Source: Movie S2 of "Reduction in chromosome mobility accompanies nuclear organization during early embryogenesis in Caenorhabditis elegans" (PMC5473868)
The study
The authors label one pair of homologous chromosomal loci in living embryos, track the two spots in 3D in interphase nuclei at several stages from 2 to 48 cells, and analyse the distance between them and how it changes.

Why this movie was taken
It is the representative tracking example for the 4-cell stage. A lacO repeat inserted in the genome is bound by GFP::LacI (green), expressed from the pie-1 promoter. Two strains with different insertion sites (AV221 and CAL0872) were used; which is shown is not stated. In the tracking display, two white dots mark the lacO spots, a yellow dot marks the centre of the nucleus and lines show the spot trajectories; the line colours are not explained. Single panel. Spinning-disk confocal, nine planes 2 µm apart, every 20 s, at 25 °C. Printed clock (min:sec) runs 00:00 to 08:00. Scale bar 5 µm.

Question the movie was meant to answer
How do the two homologous loci move relative to each other within an interphase nucleus at the 4-cell stage?

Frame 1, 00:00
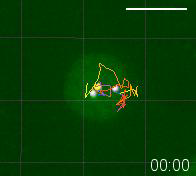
The system is one interphase nucleus in a 4-cell C. elegans embryo, carrying a maternal and a paternal copy of the same chromosome. Each copy bears a lacO array occupied by GFP::LacI, supplied through the germline-active pie-1 promoter. Early embryonic cycles are known to alternate rapidly between DNA replication and mitosis with little or no gap phase, so chromosomes have only minutes to decondense and replicate before condensing again. Within that window, a locus jiggles by thermal and ATP-dependent chromatin motion, restrained by its chromosome's polymer chain, crowding and any attachment to the nuclear envelope. The experiment asks whether the two homologous loci approach, separate or wander independently; whole-nucleus drift or rotation could carry both along without changing their separation.

The nucleus already retains a faint, roughly round pool of GFP::LacI, about 5 µm across, consistent with an intact envelope and interphase. Most of this haze is probably unbound protein. The homologous loci are clearly apart, roughly 2 µm in projection, so they are not paired now; depth could make the true distance larger. One lies near the marked nuclear centre, the other farther out. Trajectories are already drawn at time zero, apparently covering later positions, so they cannot yet be read as past motion.

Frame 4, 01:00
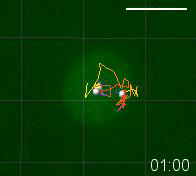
The two homologous loci move unequally, and a brief approach does not become pairing. By 00:20 the inner locus has shifted almost 1 µm toward its homologue, which barely moves, halving their projected separation to about 1 µm. By 00:40 they are nearly 2 µm apart again, as the inner locus swings back toward the nuclear centre and the outer one steps away; the final 20 s bring only smaller shifts, ending near 2.1 µm.

The nuclear centre stays almost fixed, so drift of the whole nucleus cannot explain this, though rotation or movement in depth could contribute. Reversal within 20 s fits locally driven, tethered chromatin better than steady attraction; the outer locus may be more constrained at this moment, but one minute cannot show that. The GFP::LacI pool widens by about 0.3 µm without losing brightness, probably because the nucleus is growing by import. The loci follow lines drawn in advance, supporting the earlier reading of the tracks.

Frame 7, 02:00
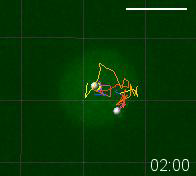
The two homologous loci separate further, and this time the outer locus does most of the travelling. It makes three successive steps of roughly 0.5-0.7 µm, ending about 1.5 µm from where it stood at 01:00. The inner locus covers similar steps but circles the marked centre, finishing only about 0.5 µm away. Their projected separation holds near 2.1 µm until 01:20, then rises to about 2.7 µm.

The two loci swing in opposite senses around a nearly stationary centre, so rigid in-plane rotation of the nucleus cannot explain this; local, independent chromatin motion probably can, although tilt or depth could add to it. The outer locus's run weakens my earlier suggestion that it was more constrained, but three aligned steps do not prove directed transport.

The GFP::LacI pool now spans just over 6 µm, strengthening the case for nuclear growth, probably through import. Expansion could widen the gap somewhat, but not produce the largely sideways path of the outer locus.

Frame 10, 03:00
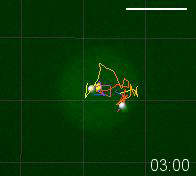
The homologous loci approach again without pairing. Their projected separation falls from about 2.7 µm to 2.0 µm at 02:20 and 1.3 µm at 02:40, then jumps to about 2.9 µm as the inner locus recoils past the nuclear centre by roughly 1.6 µm in 20 s. The approach is therefore transient; nothing here indicates a lasting link between the homologues.

The outer locus shuttles back and forth near the nuclear margin along almost the same line, with its steps shrinking from about 1 to 0.3 µm. That argues against its earlier run being sustained transport and suggests a restraint, perhaps the chromosome chain or the envelope. The inner locus roams farther but ends only about 0.4 µm from its start.

Steps above 1 µm are large for purely thermal chromatin motion, so active forces or nuclear rocking probably contribute. Both loci shift partly together in the first step, then diverge in the last. The GFP::LacI pool widens a little more, to about 6.4 µm, so the nucleus is probably still growing in interphase; its contrast over the cytoplasm falls by about a fifth, perhaps through dilution and bleaching together.

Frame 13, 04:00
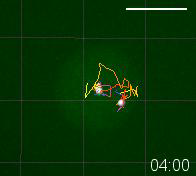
The homologous loci settle about 2 µm apart in projection, without pairing. Their separation falls from about 2.9 to 2.1 µm by 03:20, as the inner locus returns about 0.7 µm to the nuclear centre, then stays near 2.0-2.2 µm. That steady distance hides a large excursion: the outer locus swings about 1.4 µm along an arc around its homologue, returns by 03:40, and ends only about 0.3 µm from its start. The inner locus meanwhile moves only about 0.2 µm per step after its first return.

The return again suggests a restoring restraint, probably the chromosome chain or envelope contacts. The contrast between loci does not prove independent motion here: rocking of the nucleus by roughly 35° could carry the outer locus that far while barely moving one beside the centre. Active chromatin motion is an alternative, and error in locating the spot could exaggerate a swing resting on one time point.

The GFP::LacI pool nearly keeps its width, but its contrast over the cytoplasm falls by almost a third. So little widening cannot dilute it that much, so bleaching probably contributes; the bounded pool still indicates an interphase nucleus.

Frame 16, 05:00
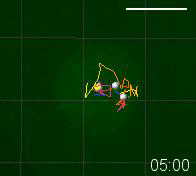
The homologous loci draw together for a full minute, with their projected separation falling stepwise from about 2.1 to 1.8, 1.4 and 1.1 µm, but they remain distinct. The partners share the approach by turns. The outer locus first steps about 0.4 µm, then swings back roughly 0.9 µm by 04:40. The inner locus makes the last step, about 0.8 µm, while its partner barely moves, and ends about 1.4 µm from the nuclear centre.

With the centre nearly still, neither nuclear drift nor rigid in-plane rotation explains the shortened gap. Tilt could, if the inner locus lay well above or below the centre, so the true 3D distance may have changed less. Otherwise, independent chromatin motion within tethered chromosomes probably brought them close by chance. Attraction cannot be excluded, but the earlier approaches reversed within 20 s.

The GFP::LacI pool widens again, from about 6.5 to almost 7 µm, while dimming further. The nucleus therefore seems to be still intact and expanding, so the loci approach each other against a general spreading of the nuclear space.

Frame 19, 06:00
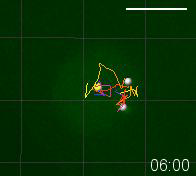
The homologous loci stay close for about 40 s and then separate without pairing. Their projected distance is 1.1-1.3 µm until 05:40, then nearly doubles to about 2.1 µm by 06:00 as both move apart, by roughly 0.4 and 0.6 µm. This is their longest approach so far, yet they do not share a path: by 05:40 the formerly inner locus moves about 1 µm, mostly outward, while its homologue shifts about 0.5 µm on a different course. The drawn tracks support these identities.

Both loci swing about 12° the same way around the steady centre in that step, so rocking may contribute, but rotation in the plane cannot push one of them nearly 1 µm outward. In the final step they swing 11-13° in opposite senses, which rigid in-plane rotation cannot do, although tilt could contribute. A tight physical link is unlikely; chance proximity of separately tethered chromosomes, stirred by active and thermal forces, fits better. A weak, reversible association remains possible.

Both loci now lie about 2.5-2.7 µm from the centre, so "inner" described a temporary position, not a lasting difference in constraint. The GFP::LacI pool persists and holds near 6.9 µm, supporting continued interphase.

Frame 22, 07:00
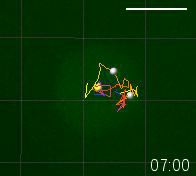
The homologous loci come together once more and then spring apart, again without pairing. Their projected separation falls from about 2.1 to 1.7 and then 1.3 µm by 06:40. It jumps to roughly 2.4 µm by 07:00, as both loci take their largest steps of this minute, about 1.5 µm each.

Much of this motion is shared. Both loci swing the same way around the steady nuclear centre in each 20 s step: roughly 10° one way, 20-25° back, then 30-50° forward again. Both also draw 0.6-0.7 µm nearer the centre by 06:40. Rocking with some tilt could do this, perhaps under microtubule-motor forces on the envelope, although nothing here reports those forces and motion shared through the chromatin could look similar. This contrasts with the opposed swings seen before 02:00, so both modes probably operate.

Rigid rocking in the plane cannot change the gap, so the approach and recoil still need relative chromatin movement or tilt. The GFP::LacI pool persists at unchanged width and brightness, consistent with an intact interphase nucleus.

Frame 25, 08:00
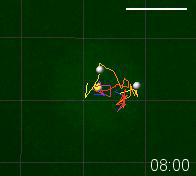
The homologous loci end the movie farther apart than at any earlier minute mark, after first moving together. By 07:20 both swing about 20-25° the same way around the steady nuclear centre, keeping their projected gap near 2.4 µm; this supports my suggestion of nuclear rocking. By 07:40 they swing in opposite senses, by 15-20° each, and the gap leaps to about 3.9 µm, the widest in these notes. It eases to 3.3 µm by 08:00 as both loci shift, one 0.6 µm inward and the other about 0.85 µm along the nuclear margin, each closing part of the gap.

In-plane rocking cannot produce that leap, so relative chromatin motion or tilt must add to it. Across eight minutes the homologues have ranged from roughly 1 to 4 µm apart, with every approach reversing. Separately tethered chromosomes in a larger, agitated nucleus fit this better than stable pairing, though weak contacts and a late drift apart remain possible.

The GFP::LacI pool still spans about 6.9 µm but loses about a fifth of its contrast, and by 08:00 looks patchier and softer-edged. The surrounding cytoplasm does not brighten. Bleaching could account for the dimming; early envelope leakage before mitosis is possible but unproven.

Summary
In this 4-cell-stage nucleus, two homologous loci bound by GFP::LacI move as points on separate chromosomes, probably jostled by thermal and active forces and restrained by the chromosome chain, crowding or envelope contacts. They begin about 1.9 µm apart in projection, halve that gap at 00:20, and reach 2.7-2.8 µm by 02:00. A second approach (1.3 µm, 02:40) reverses within 20 s. After a steadier spell near 2 µm around 04:00, they stay within about 1.4 µm from 04:40 to 05:40, their longest approach, then part. A last approach (1.3 µm, 06:40) gives way to 3.9 µm at 07:40 and 3.3 µm at 08:00. Some steps are shared around the nuclear centre, suggesting rocking; others oppose. The nucleus widens from about 5.3 µm to 6.1 µm by 02:00 and almost 7 µm by 05:00, then stops growing. Meanwhile the nucleoplasmic GFP::LacI haze loses about two thirds of its contrast, mostly between 02:00 and 05:00, but stays bounded. Neither envelope breakdown nor mitosis is evident, although the patchy final haze leaves the envelope's state uncertain.

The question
Partly answered. The homologous loci in this nucleus wander relative to each other, approaching and separating repeatedly without lasting pairing. The approaches at 00:20, 02:40, 04:40-05:40 and 06:40 all reverse, and 07:40-08:00 shows the widest gaps; yet the mean projected gap is about 2.0 µm in both halves of the movie, so no net approach or separation is established. The shared swings after 06:00 show that a locus's own path may mix chromatin motion with nuclear rotation, so their separation is the better measure. The view is projected, with planes 2 µm apart, so true distances are at least those seen and some changes may be tilt. The drawn tracks support the locus identities used here after the close approach. One nucleus cannot establish a typical rate, random motion or a stage-dependent trend.

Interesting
First, both loci keep largely to one half of the nucleus for eight minutes despite large steps; one never crosses the midline, and the other passes it by at most about 0.6 µm. Envelope tethering is one possible cause: in C. elegans embryos, autosome arms associate with the nuclear membrane while central regions loop out (PMC3046480). Inherited centromere-telomere polarity is a less likely cause, because these chromosomes are holocentric (PMC3046480). Confidence is low with one nucleus, and the drawn tracks appear to run past the last shown positions into the other half. Labelling the envelope and chromosome ends, then repeating after tether depletion, would test it.

Second, the loci swing together by 10-50° in four successive steps from 06:00 to 07:20. The nucleus may be rocked by microtubule motors through the envelope. The study's 8-cell example shows a clearer case, with both loci travelling roughly 70-115° the same way around the centre. Confidence is low to moderate for shared motion here, since the loci's steps are uncorrelated over the whole movie, and low for its cause; tracking envelope marks with the loci, with and without dynein or LINC-complex depletion, would separate rocking from chromatin motion.

Third, the GFP::LacI haze dims as the nucleus widens. If the nucleus is spherical, its volume roughly doubles, but from 02:00 to 05:00 contrast halves while volume rises only by about 45%, so dilution alone is probably not enough. The cytoplasm dims too, and the 2-cell and 8-cell examples fade similarly, which favours bleaching over leakage. Confidence is high for dimming, moderate for bleaching, because display scaling is unknown; varying laser exposure and adding envelope and import reporters would distinguish these.

